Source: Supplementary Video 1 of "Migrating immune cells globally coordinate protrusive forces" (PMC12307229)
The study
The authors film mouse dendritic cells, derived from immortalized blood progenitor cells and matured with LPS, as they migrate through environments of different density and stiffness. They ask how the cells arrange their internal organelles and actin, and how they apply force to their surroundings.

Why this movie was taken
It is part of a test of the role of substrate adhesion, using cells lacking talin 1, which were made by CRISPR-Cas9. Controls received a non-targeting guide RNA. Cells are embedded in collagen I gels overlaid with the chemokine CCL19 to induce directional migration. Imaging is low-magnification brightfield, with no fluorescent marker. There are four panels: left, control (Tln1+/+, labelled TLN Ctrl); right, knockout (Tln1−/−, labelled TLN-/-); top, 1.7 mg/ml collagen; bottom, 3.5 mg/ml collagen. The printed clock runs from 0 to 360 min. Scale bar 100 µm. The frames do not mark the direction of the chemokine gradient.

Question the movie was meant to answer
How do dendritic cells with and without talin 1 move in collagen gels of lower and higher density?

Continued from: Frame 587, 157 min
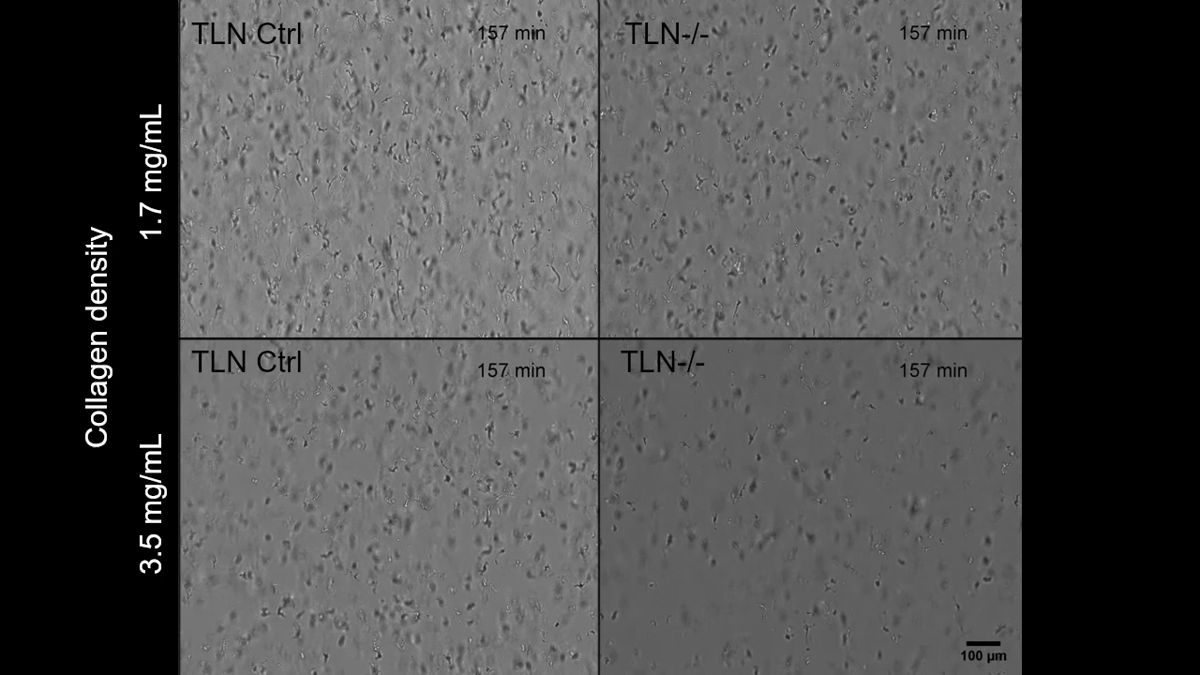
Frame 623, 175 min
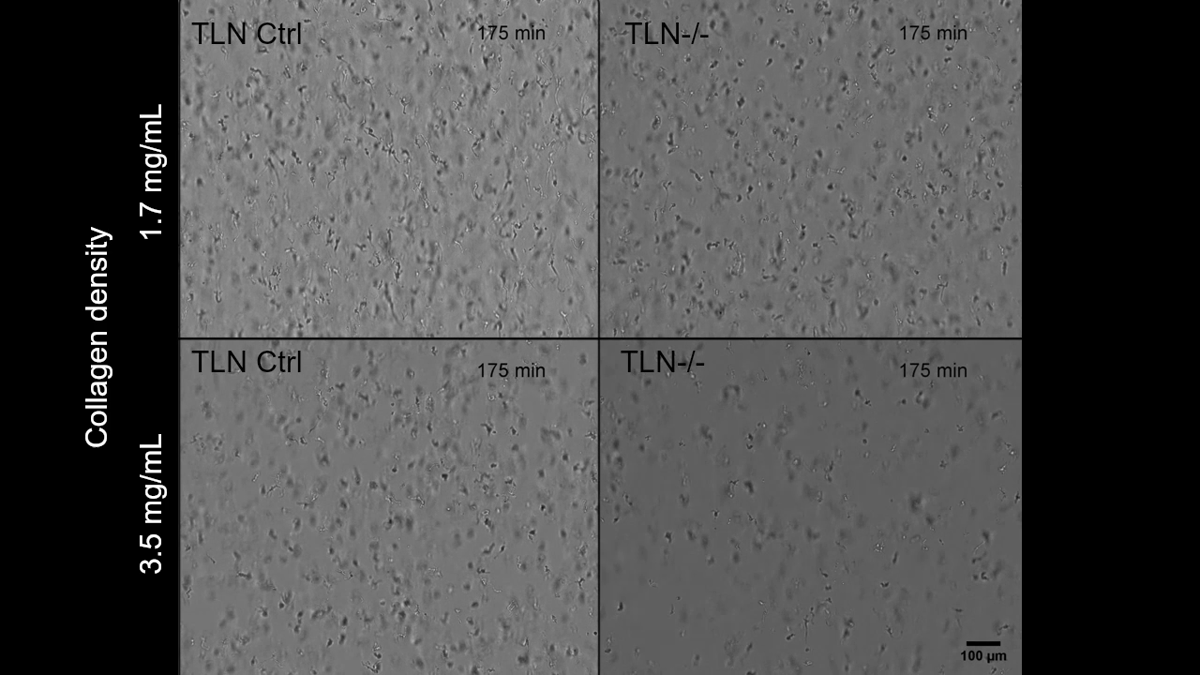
Control cells in the loose gel are linking up and parting again within minutes as they stream through. Near the middle of their field, several form a branched, chain-like array by about 166 to 169 minutes, and by 175 minutes it has resolved into shorter, separate bodies. Cells advancing at about 0.9 µm/min probably converge on shared pores, then actin-driven fronts and myosin-driven retraction carry them apart. The long, sinuous cell low on the right stays almost in place as its curve relaxes, so it is an exception to the general advance.

Loose-gel knockout cells travel the same way at about 0.8 µm/min. Their long-standing clump is less compact by 175 minutes, with slender forms in and around it, which weakens the suggestion that it is simply unhealthy cells, although a focus change could contribute.

In the dense gel, one talin-deficient cell left of centre now has a hooked outline close to its earlier position, and several neighbours have barely moved. Protrusion in these cells outpaces body movement, yet the population as a whole advances at about 0.4 µm/min, as do dense-gel controls. The laggards therefore do not point to a talin defect.

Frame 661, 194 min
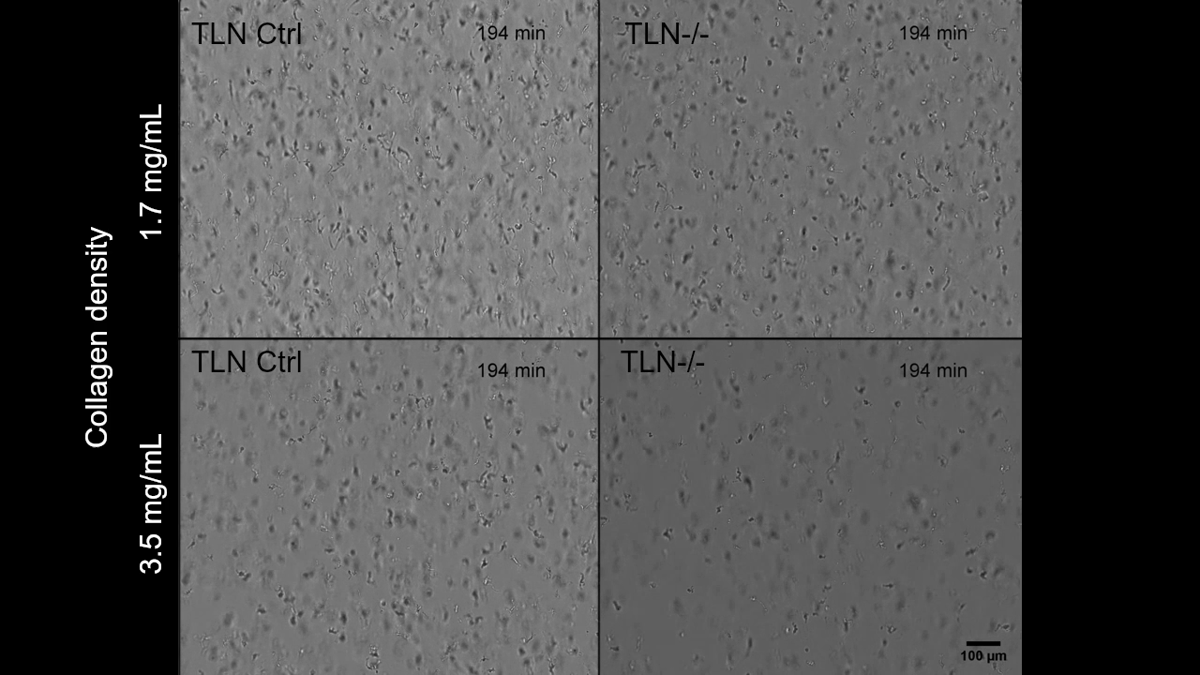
Control cells in the loose gel are moving at their fastest, about 1.2 µm/min toward the upper edge, and some are gathering again. Near the middle of their field, the separate bodies seen at 175 minutes give way by about 182 to a branched, looping array that is still there at 194, at the place where the earlier chain dissolved. Since most neighbours stream on, repeated gathering at one site suggests a local feature of the mesh, perhaps a junction of pores or aligned fibres, that delays successive cells, although the same cells could be reconnecting. Lower down, slender cells draw into a long, thin line from about 188 minutes, probably sharing one track. The sinuous cell low on the right is no longer clearly recognisable.

Loose-gel knockout cells also advance, at about 0.8 µm/min, branching and regrouping around the old clump. In the dense gel, the hooked talin-deficient cell left of centre becomes a more elongated body in nearly the same place, and several neighbours on the right barely shift. A dense-gel control cluster also lingers. Both dense-gel populations still make headway, about 0.5 µm/min for controls and 0.3 for the few knockouts that can be followed, a gap too small to read at these numbers.

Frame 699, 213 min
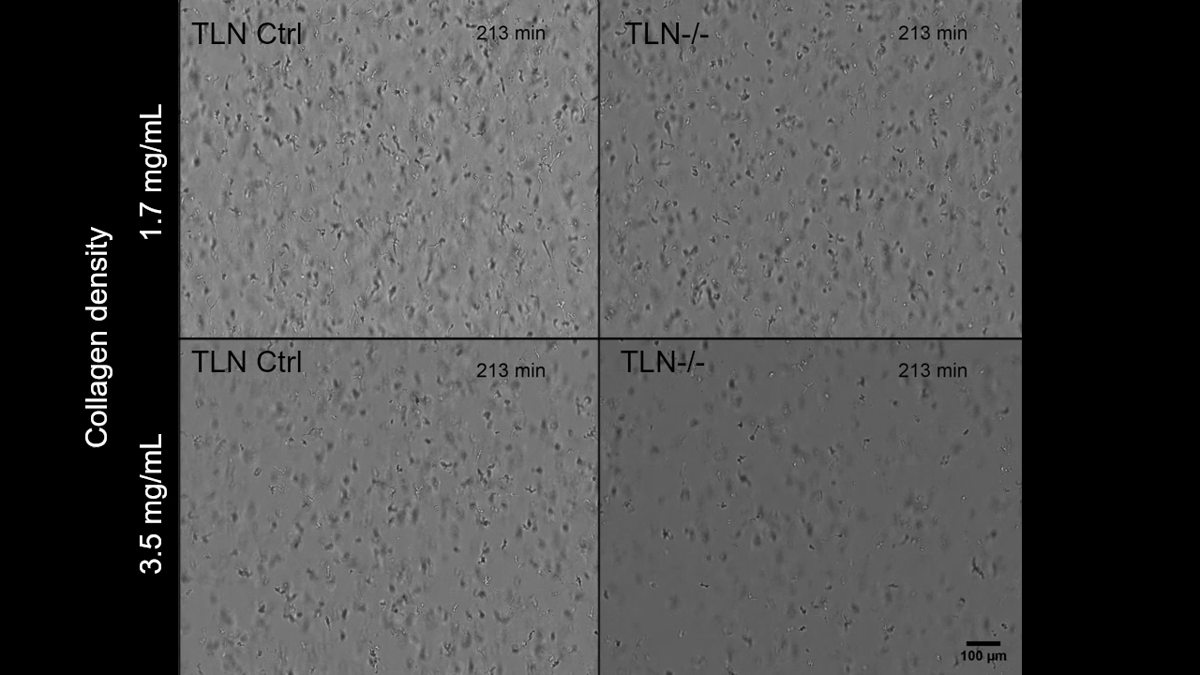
Control cells in the loose gel are turning over their contacts at different rates while the population advances at about 1.0 µm/min. The looping array near the middle of their field keeps a sinuous core throughout these 19 minutes, in which a freely moving neighbour covers about 20 µm. That fits a lasting feature of the mesh there but could equally be the same cells remaining in contact. Lower down, the thin line fades by 213 minutes, and cells that briefly cross in an X at about 204 to 206 minutes separate into distinct bodies. A new long, thin form appears on the right from about 206 minutes, probably a cell stretching along an open track.

In the dense gel, one talin-deficient cell left of centre goes from slender to forked almost in place, and a neighbour farther down barely moves. A larger branched form appears low on the right by 213 minutes, perhaps several cells meeting. Dense-gel controls also retain their cluster right of centre. Even so, both genotypes there still drift forward at about 0.3 µm/min, and loose-gel knockouts at about 0.8 while some gather around the old clump. Density sets the pace, and no talin-specific delay shows.

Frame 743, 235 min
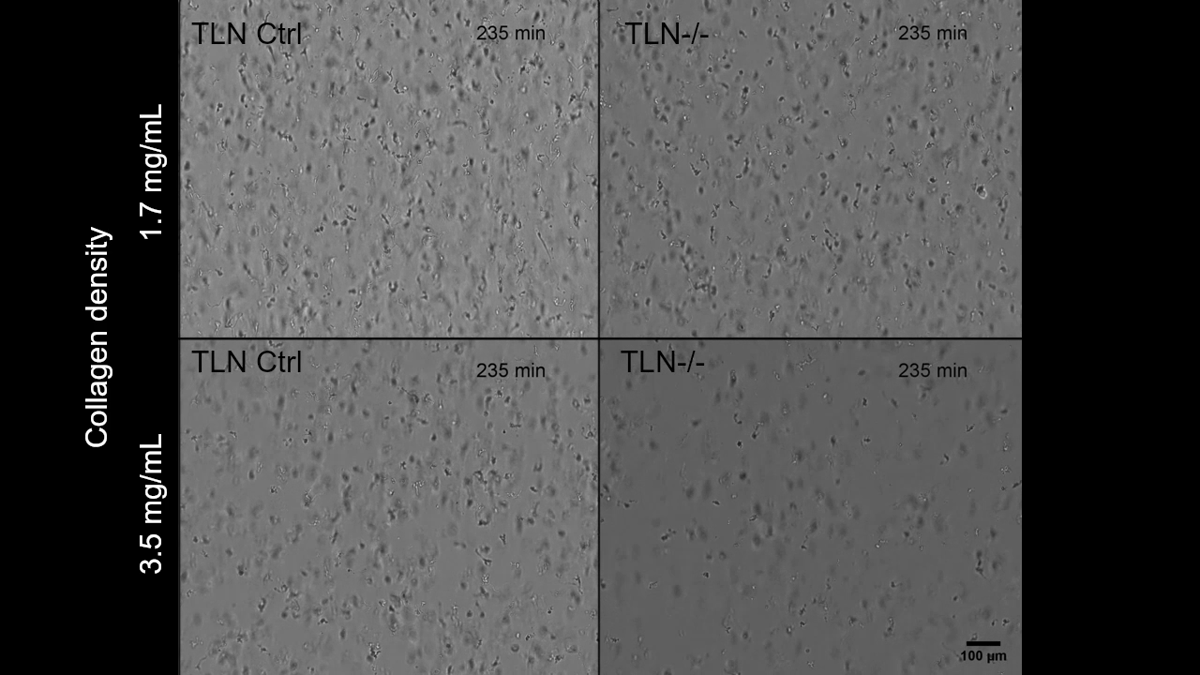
Control cells in the loose gel are coming apart from their longer gatherings. The looping array near the middle of their field stays connected until about 228 minutes, then resolves by 235 into short, separate bodies close to the same place. A chain lower and to the left also breaks into compact pieces. Myosin-driven retraction of shared or crossing processes probably separates the cells, although a small focus change could shorten outlines too. The long, thin cell on the right shortens while hardly moving, so its stretch has not become travel, unlike the population around it, which advances at about 0.85 µm/min.

In the dense gel, the talin-deficient branched form low on the right divides into several small bodies, supporting the idea that it was a meeting of cells. The forked cell left of centre gives way to compact forms nearby, so processes are being withdrawn as well as extended. Dense-gel controls also keep their cluster. Both genotypes there move forward at about 0.3 µm/min, and loose-gel knockouts at about 0.6. Speeds are beginning to ease off in the loose gel, in talin-deficient cells and controls alike, which suggests a weakening cue or tiring cells more than a loss of grip.

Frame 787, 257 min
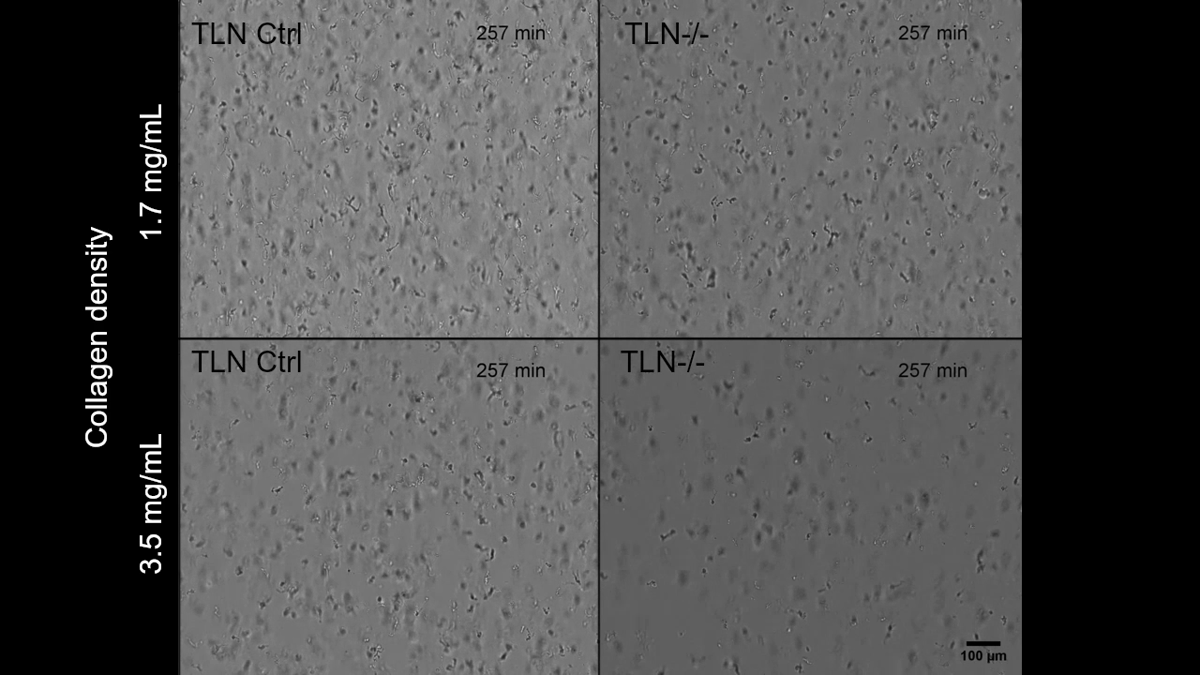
Control cells in the loose gel are reconnecting. The compact pieces left by the lower chain at 235 minutes stay close together, then by 254 to 257 draw out into a branched, star-like form with a thin chain beside it. This lies about 200 µm from the place where the looping array formed and dissolved, so gatherings are not confined to one junction; travelling cells probably meet wherever open tracks cross. Higher up, a thin oblique process extends from about 254 minutes, probably a front probing ahead of its cell body. Most neighbours keep moving toward the upper edge, at about 0.8 µm/min.

Loose-gel knockout cells do something similar: small bodies low in their field give way to a branched form while the population advances at about 0.6 µm/min, so neither such gatherings nor travel requires talin.

In the dense gel, a talin-deficient cell left of centre has scarcely moved in 22 minutes, while another higher up has become forked. Dense-gel controls have loosened their cluster right of centre. Dense-gel advance is now slow in both, about 0.3 µm/min for controls and 0.1 for the few knockouts, too few to call a difference.

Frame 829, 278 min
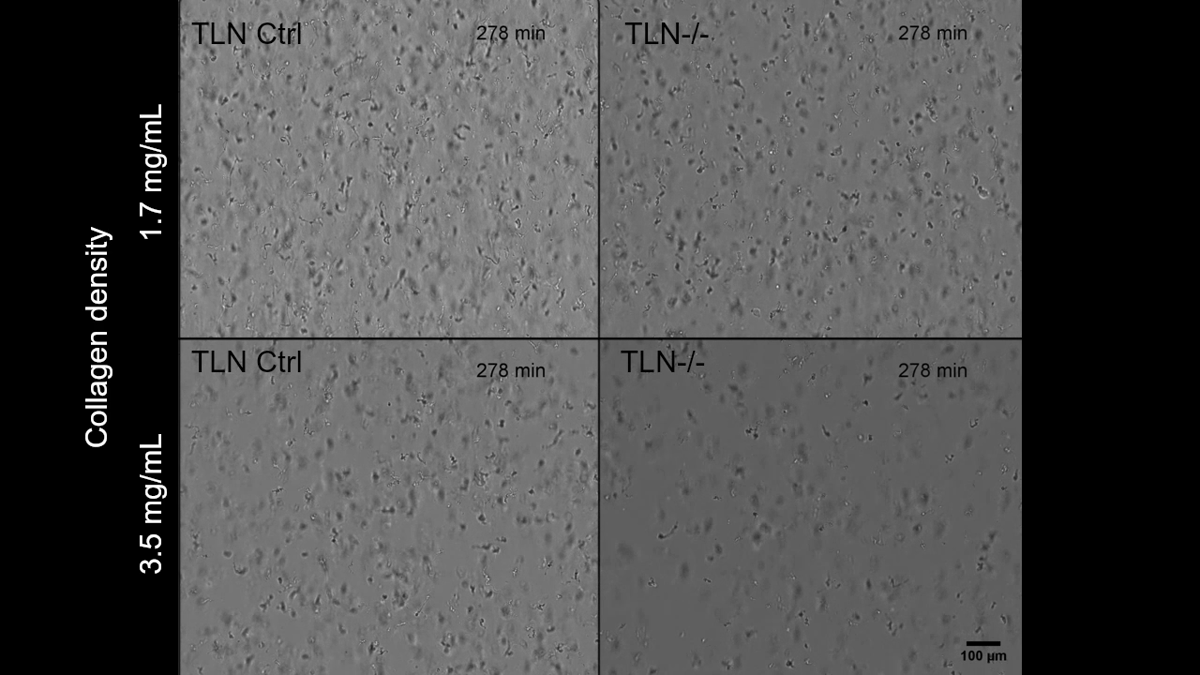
Control cells in the loose gel are breaking up their latest gathering and moving on. The star-like group loses its shape by about 264 minutes; a smaller fork occupies the area around 271, and slim, mostly separate bodies by 278. Lower down, a forked form appears by 268 minutes and keeps its place while its arms lengthen, probably a cell, or two in contact, testing more than one pore. Loose-gel knockouts also part: their branched form low in the field is now smaller bodies. Around these groups both genotypes still head for the upper edge, controls at about 0.8 µm/min and knockouts at about 0.6.

In the dense gel, the talin-deficient cell left of centre swaps a short, two-ended shape for a curved body with a thin process, yet stays put. At least three others higher up hardly move in 21 minutes. Protrusion without body advance therefore persists in these cells, consistent with a nucleus held at a pore or poor traction. Dense-gel controls redraw their outlines more, but they too advance only slowly: both genotypes average about 0.2 µm/min, so holding back is not peculiar to the knockout.

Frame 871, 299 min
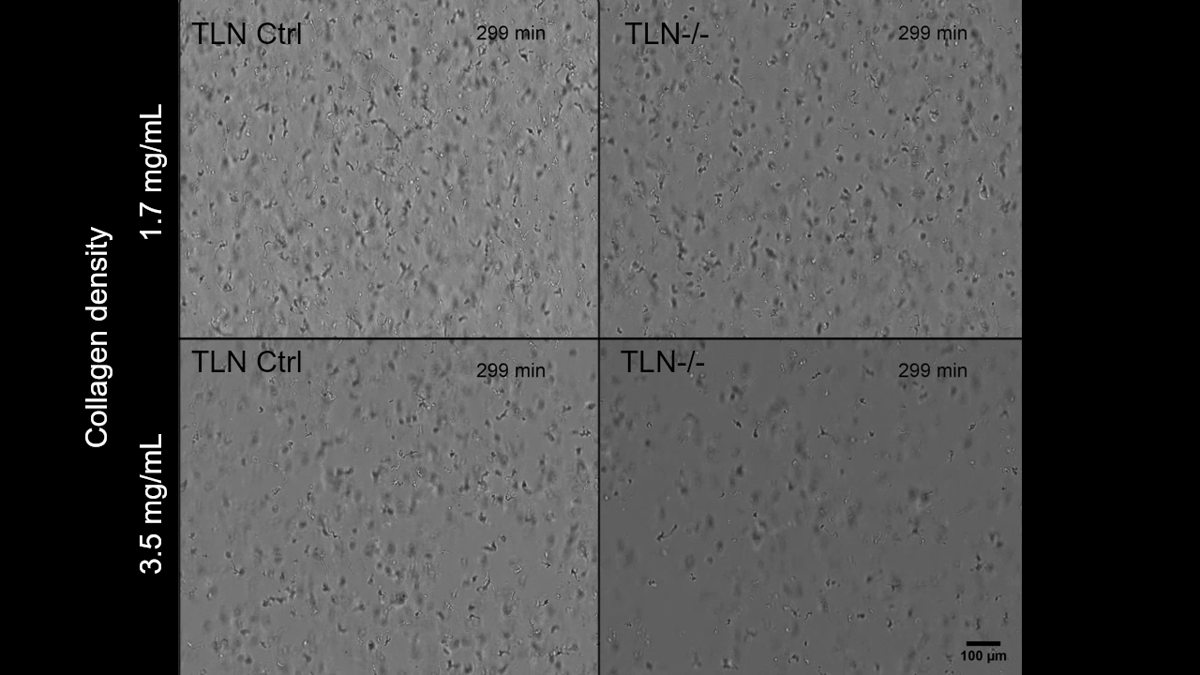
Control cells in the loose gel are assembling another connected array in the upper middle of their field. Separate bodies there link from about 288 to 292 minutes and by 299 form a branched chain with a long sideways arm. The chain overlaps the place where the looping array stood until about 228 minutes. An hour of steady travel should by then have replaced most of the cells, so its return strengthens the case for a lasting junction of pores or fibres there, though a few resident cells could also seed it. The forked form lower down keeps its place until about 292 minutes, then looks like two slim bodies side by side, favouring two cells in contact over one testing two pores.

The general advance is easing in every gel: about 0.65 µm/min for loose-gel controls, 0.5 for loose-gel knockouts and 0.2 for both genotypes in the dense gel. There, the talin-deficient cell left of centre turns its curved body into a straighter, forked one without leaving its spot, and another higher up extends thin processes in place. A spread dense-gel control cell right of centre becomes compact nearby, also with little travel, so confinement brakes both genotypes.

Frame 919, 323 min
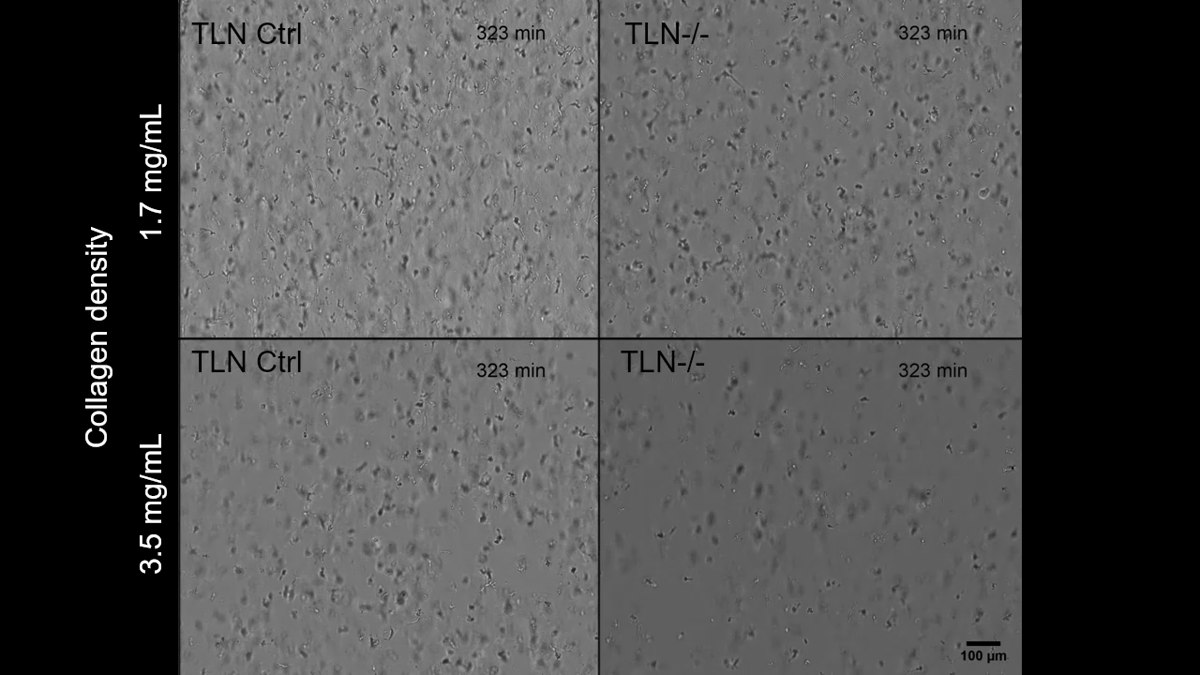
Talin-deficient cells in the dense gel are pulling processes back. The cell left of centre shortens from its straight, forked shape to a compact body in nearly the same place, leaving a slim separate piece beside it, and the one higher up that had spread thin processes is now a small, dark body at its old position. Myosin contraction probably withdraws fronts that never got the nucleus through a pore or gained enough purchase, though a slight focus change could also hide thin processes. Dense-gel controls also keep a cluster near the top of their field, and both genotypes average only about 0.2 µm/min, so tight pores hold back cells with and without talin.

In the loose gel, the control chain thins and breaks into separate pieces by about 311 minutes. Below it a thin process running sideways, across the common axis, is recognisable from about 300 minutes and still there at 323, probably probing a side track. A loose-gel knockout cell near the top of its field also draws out a long, thin process, so such reach does not require talin. Most moving cells of both genotypes still head for the upper edge, though more slowly than before, at about 0.65 µm/min for controls and 0.4 for knockouts.

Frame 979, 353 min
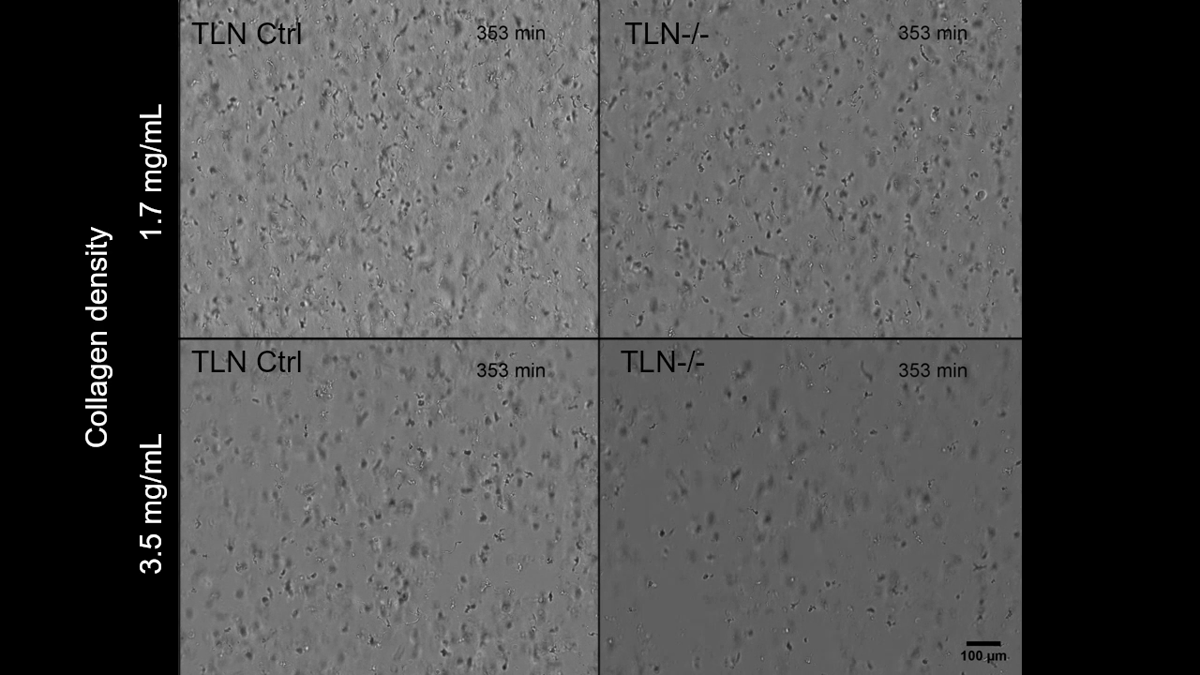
Control cells in the loose gel swap a probing process for another lasting gathering. The thin sideways process is gone by 328 minutes, and a grainy, looping form occupies nearly the same site through 353, again where the earlier looping array had stood. It is probably several cells with overlapping, ruffling processes, or one broadly spread cell, held at a persistent junction in the mesh. Just below it, bodies bunch and redraw within minutes, while slender cells line up obliquely near the lower right by 348, so movement and lingering coexist where pores are wide. Loose-gel knockouts also remodel: the long process near the top of their field is lost, and a thin sideways form appears lower down. Both genotypes still move toward the upper edge, but at only about 0.5 µm/min.

In the dense gel, the talin-deficient cell left of centre and the dark one higher up remain at their 323-minute positions; the dark one puts out a new short process without shifting. A grainy dense-gel control group near the top also stays put. Advance there has nearly stopped, about 0.2 µm/min in controls and 0.1 in knockouts, so confinement still slows both, while the cue that drove them may be fading.

